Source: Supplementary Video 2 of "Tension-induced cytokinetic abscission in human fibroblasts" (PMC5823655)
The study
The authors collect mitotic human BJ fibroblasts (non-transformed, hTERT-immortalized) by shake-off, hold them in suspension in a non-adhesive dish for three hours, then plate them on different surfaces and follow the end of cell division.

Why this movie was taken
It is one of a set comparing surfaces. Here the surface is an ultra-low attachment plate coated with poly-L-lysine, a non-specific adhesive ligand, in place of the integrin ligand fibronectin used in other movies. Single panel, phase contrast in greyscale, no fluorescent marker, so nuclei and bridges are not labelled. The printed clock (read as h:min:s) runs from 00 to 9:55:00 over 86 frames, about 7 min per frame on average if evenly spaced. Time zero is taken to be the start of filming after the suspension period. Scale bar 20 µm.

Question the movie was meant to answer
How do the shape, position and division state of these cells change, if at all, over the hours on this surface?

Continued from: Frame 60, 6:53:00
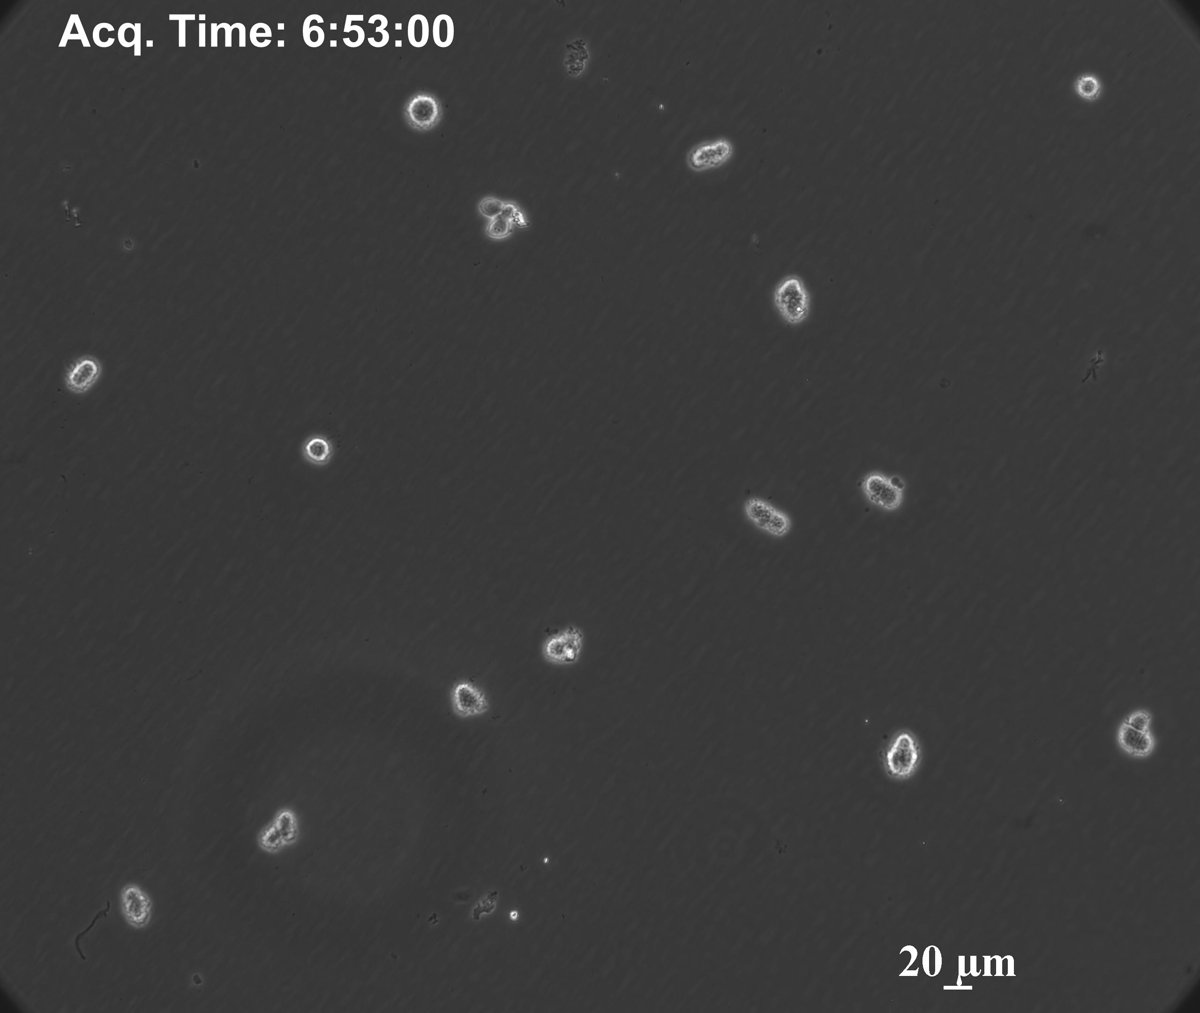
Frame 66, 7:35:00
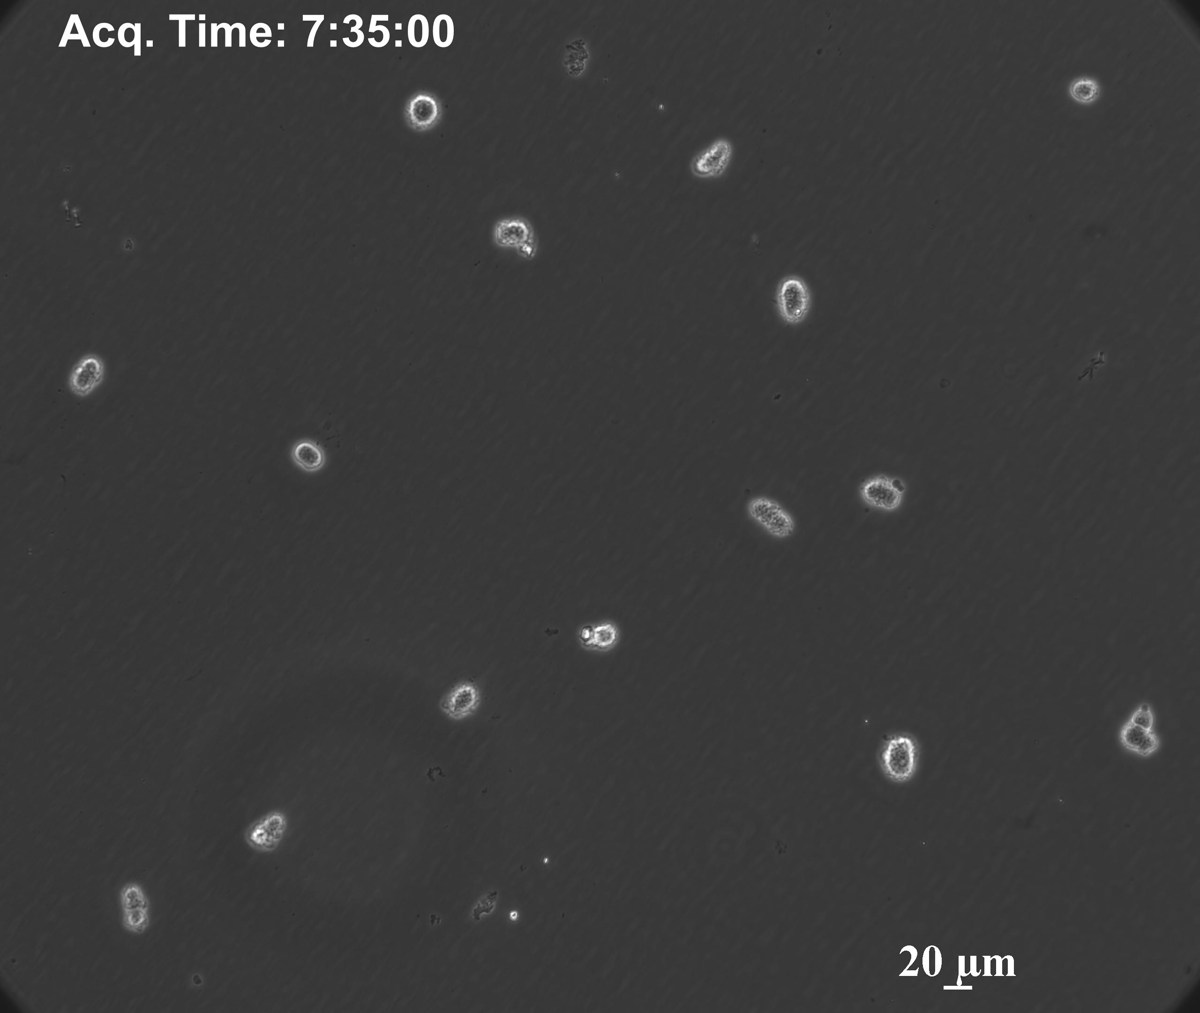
The fibroblasts still contract and roll without spreading or separating, and a small round cell, unchanging for over six hours, now begins to elongate. The cell left of centre loses its crinkled outline from about 7:00, becomes a smooth, slightly wider sphere by 7:14–7:28 and is an oval by 7:35. This could be an upright pair lying over, or a single round cell lengthening as cells do in anaphase; one oval frame does not decide. The far-upper-right round cell becomes a modest oval too.

The cell with the large refractile particle, between the centre and the lower left, moves about 26 µm. It is a small bright core at 7:21, and the particle lies on one side at 7:21 and on the opposite side by 7:35, so the body probably rolls on a weak contact; no lamellipodium leads. The upper three-lobed cell becomes two-lobed by 7:00 and compacts by 7:21, so its lobes are not stable daughters moving apart. On the lower far-right pair, the smaller lobe pushes out a smooth, round, dim bleb at 7:07–7:21, which shrinks by 7:28–7:35, fitting pressure-driven expansion and retraction; the line between the lobes remains. The bottom-left oval gains a cleft, by constriction or by turning.

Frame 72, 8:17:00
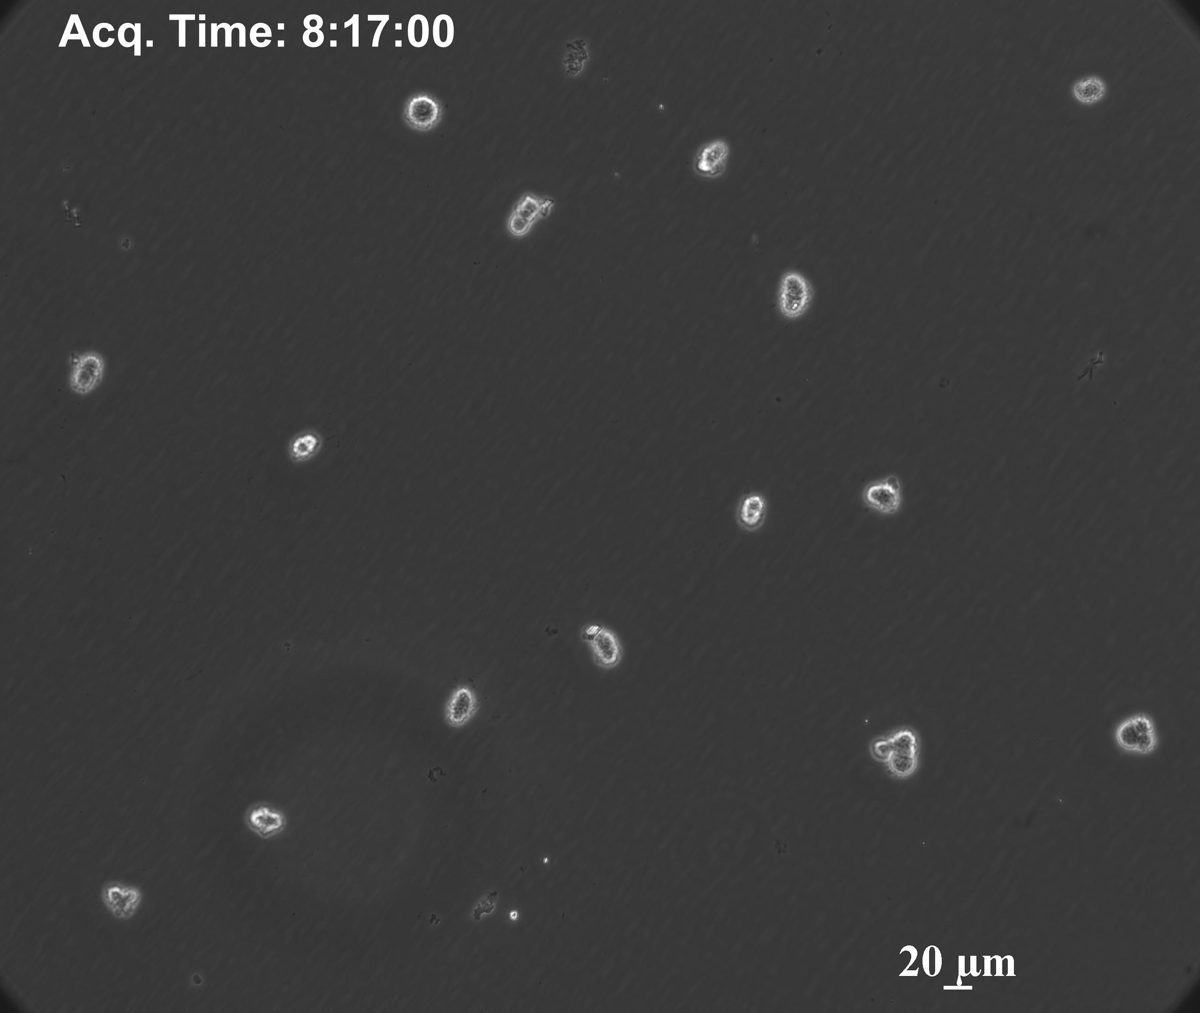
One fibroblast now seems to cleave, while the others reshape and turn without spreading or separating. The formerly round cell left of centre goes from smooth sphere at 7:28 through an oval to two nearly equal, rounded lobes with a sharp waist at 7:42–7:49. Each lobe is clearly narrower than the sphere was, as expected when one volume splits in two; a pair lying over should keep its width, as the tipping central cell does. The 14-minute course also suits anaphase elongation and furrow ingression. Detachment or weak FAK signalling strongly delays mitotic exit in other work (PMC9791049), so a late division is plausible, though without labelled DNA a contraction cannot be excluded. The lobes do not part: they are unequal by 7:56 and a small, bright, compact body by 8:10.

The central elongated cell makes a similar collapse by 7:49 and stays short and bright, which fits tipping. The large lower-right cell, a smooth oval since about 5:43, becomes notched from 7:56. By 8:10 a rounded lobe forms one end, and at 8:17 a round side lobe stands out, suggesting renewed contraction with bleb-like bulging, or hidden lobes turning into view. The far-left cell pushes out a smooth dim bleb at 7:42–7:56, gone by 8:10. The far-right pair becomes compact. The top-left round cell carries a dim ball at 7:49 only, a brief bleb or a passing particle.

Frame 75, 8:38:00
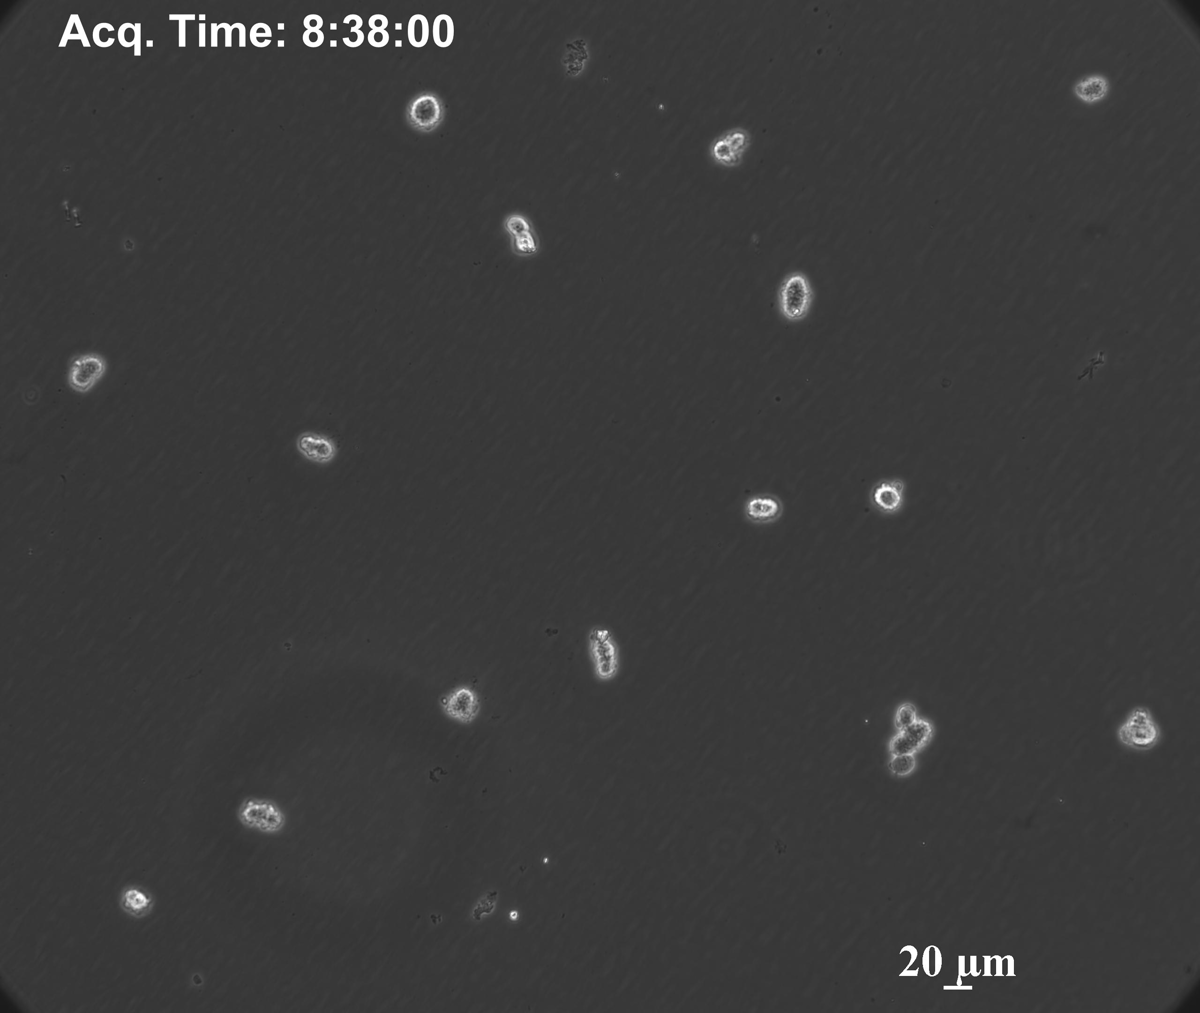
The fibroblasts still turn over their contacts and bulge without spreading, and the lower-left waisted cell gives the clearest tipping yet. It lies out with a cleft at 8:24, is small and very bright at 8:31, and is long again at 8:38. A collapse and recovery at seven-minute spacing suit a body pivoting on a small contact better than furrow regression and re-ingression. The cell left of centre lies out again by 8:24, so its two-lobed body also seems to have tipped up and down after forming. The central cell's knob-bearing neighbour shrinks to a round, very bright core by 8:31–8:38 with its knob still beside it, by tipping or contraction.

The large lower-right cell is now the most contractile. Its side lobe is pressed in by 8:24, its end lobe becomes dim and sharply necked by 8:31, and another lobe forms at the opposite end by 8:38. New lobes at different sites favour large blebs driven by cortical pressure over two daughters moving apart, though rotation could expose hidden lobes. The upper lobed cell goes from bent to two-lobed with a sharp waist, but stays joined. The top-left round cell is unchanged.

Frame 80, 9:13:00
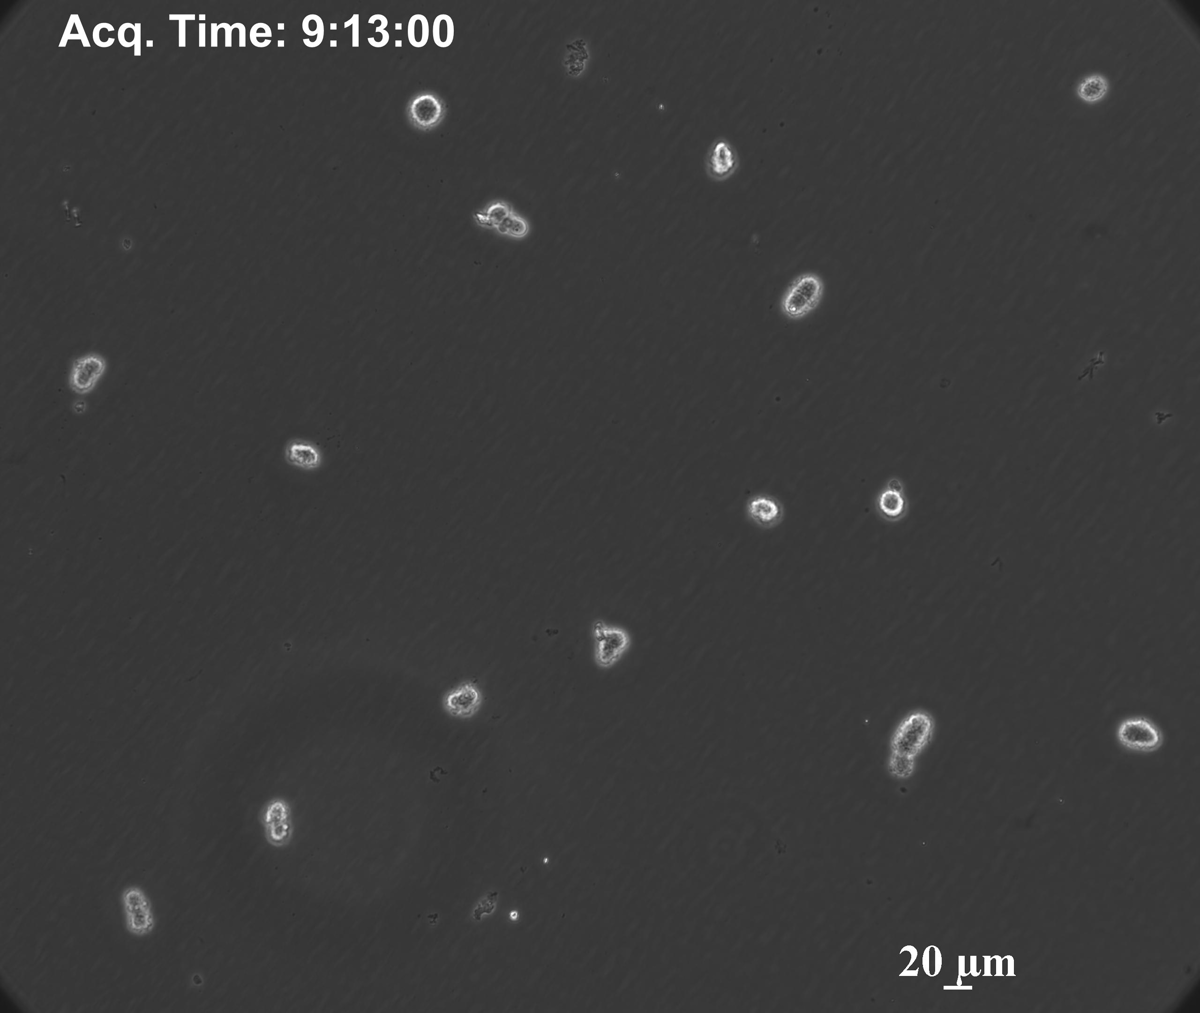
The fibroblasts keep pivoting and contracting without spreading or separating, and the large lower-right cell now reabsorbs one of its two end lobes. The upper lobe merges into a broad shoulder by 8:45–8:59, then shrinks, leaving an oblong body by 9:13. The dim lower lobe persists for the full 35 minutes, about an hour in all. Loss of the first lobe argues against two daughters moving apart, but both changes are too slow for ordinary blebs, so sustained cortical bulges fit better, with rotation perhaps hiding the upper one.

The large oval at the upper right shows a thin line across its middle from 9:06, with little change in outline. That fits a boundary between pressed-together daughters, or a deep furrow turned into view. The far-right lobed cell rounds up by 8:45 and is a smooth oval from 8:52, while the knob-bearing cell stays a bright, round core throughout; contraction or tipping would explain either. The upper-right lobed cell shrinks, lies out at 9:06 and is small and bright again at 9:13, while the bottom-left cell alternates similarly, fitting repeated tipping. The upper two-lobed cell turns through more than a right angle, carrying its attached refractile particle around, which confirms that the bright tip is not a leading edge. The top-left round cell does not change.

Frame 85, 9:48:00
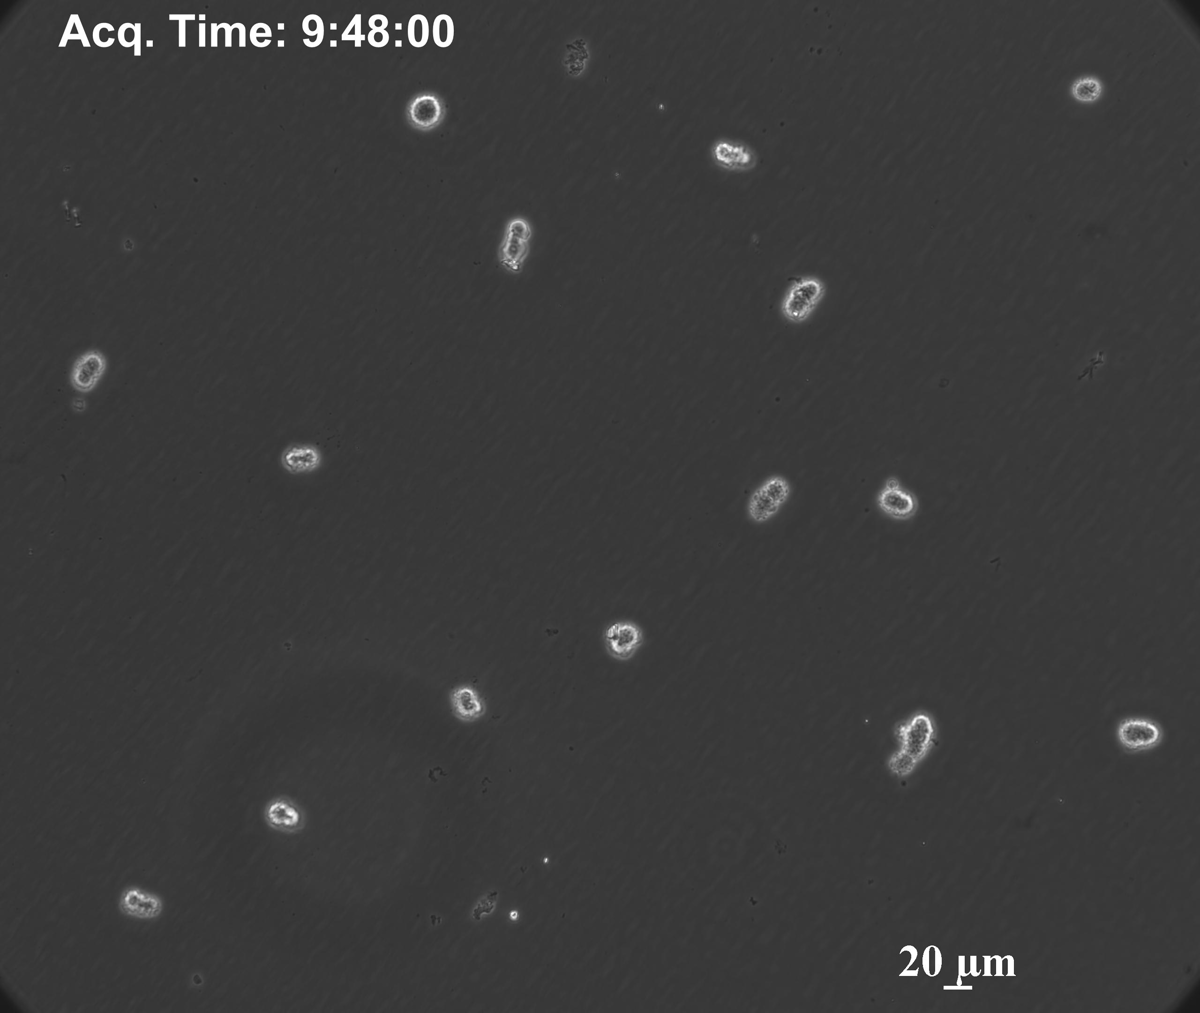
The fibroblasts remain contractile and loosely tethered, and after nearly ten hours all fifteen are still on the surface, with none visibly spread or separated. Most are near their starting points, but three have been displaced by about 45–50 µm without any leading edge. Holding by charge alone therefore seems not to start spreading in these cells, consistent with absent integrin signalling, though this movie does not measure it.

The central elongated cell lies out from its bright compact state by 9:20, then turns and is long and dim-rimmed by 9:48, as tipping predicts. The knob-bearing cell's round core becomes an oval from 9:27 with the knob attached, so its roundness was probably partly end-on viewing. The lower-left waisted cell does the reverse, staying small and bright from 9:20 to 9:41, so it is not always a brief tip; sustained contraction may contribute.

The upper lobed cell compacts, shows three lobes at 9:34, then elongates again. The large lower-right cell keeps its end lobe, now for about 100 minutes, so a stable bulge or unequal daughter fits better than a bleb. The large upper-right oval keeps its midline, sharpest at 9:27–9:41, which supports a real boundary or deep furrow that is not pulled apart. The top-left and far-right cells barely change. Abscission remains unresolved.

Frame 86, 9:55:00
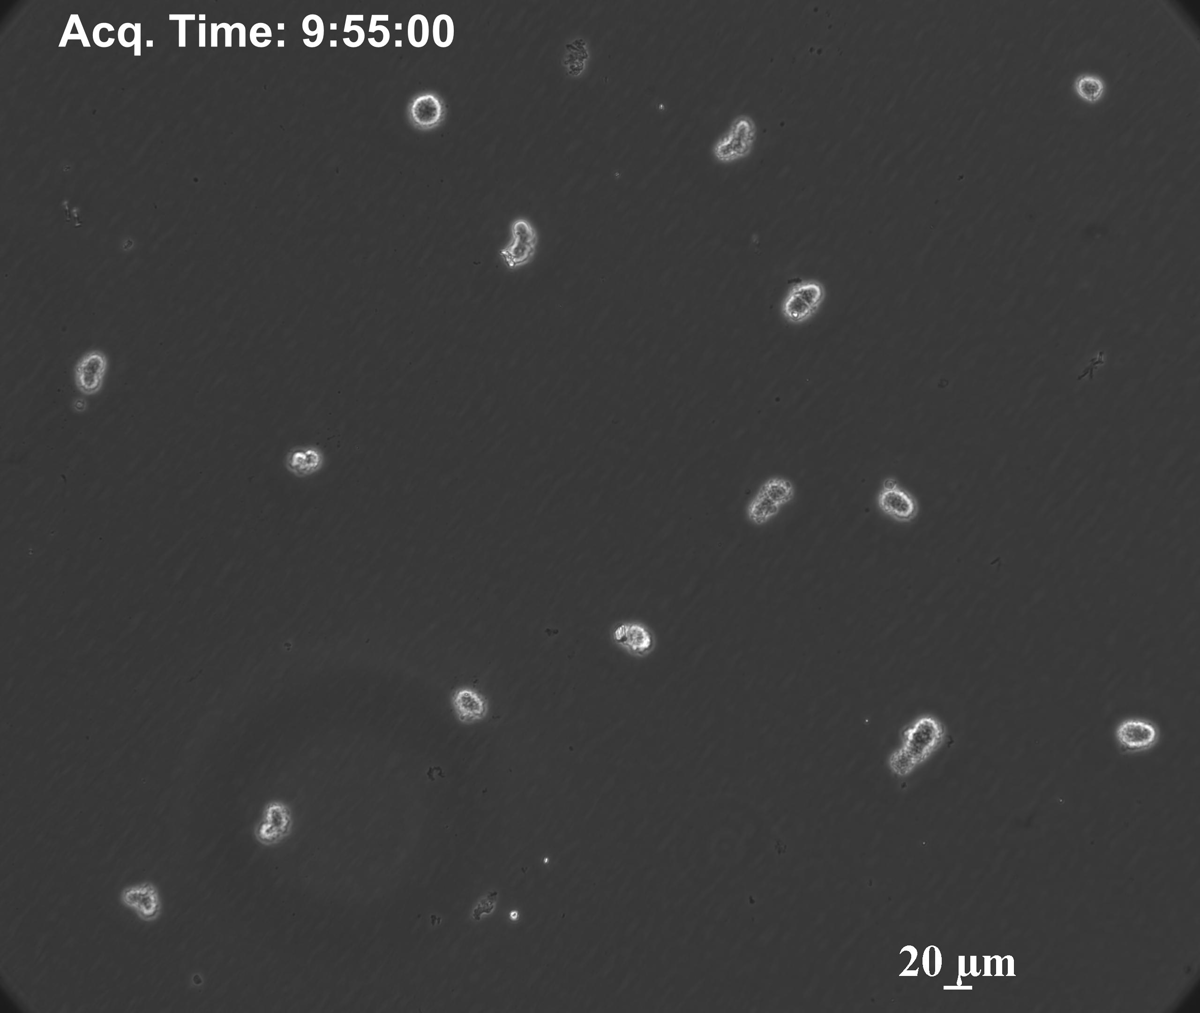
The fibroblasts end the movie as they began, contractile and turning over small contacts, and seven minutes is enough for several to change outline. The lower-left waisted cell lies out again with a notch after its long compact phase, and the upper-right lobed cell opens from a small bright body into a bent, elongated one; both fit another tip. The central elongated cell regains a waist, while the large lower-right cell keeps its dim end lobe across a broader neck, by relaxation or rotation. The late-cleaving cell left of centre shows two joined lobes again.

The large oval at the upper right still shows the sharp line across its middle, now seen repeatedly for about 50 minutes. That could be the boundary between two pressed-together daughters or a deep furrow, but either way nothing pulls the halves apart.

Over nearly ten hours all fifteen stayed attached without visible spreading or separation. Tethering by poly-L-lysine therefore permits cortical activity, and apparently cleavage in one cell, but appears insufficient for spreading or for daughters to move apart. Without labelled bridges or nuclei, failed abscission cannot be distinguished from daughters that were cut but stayed together.

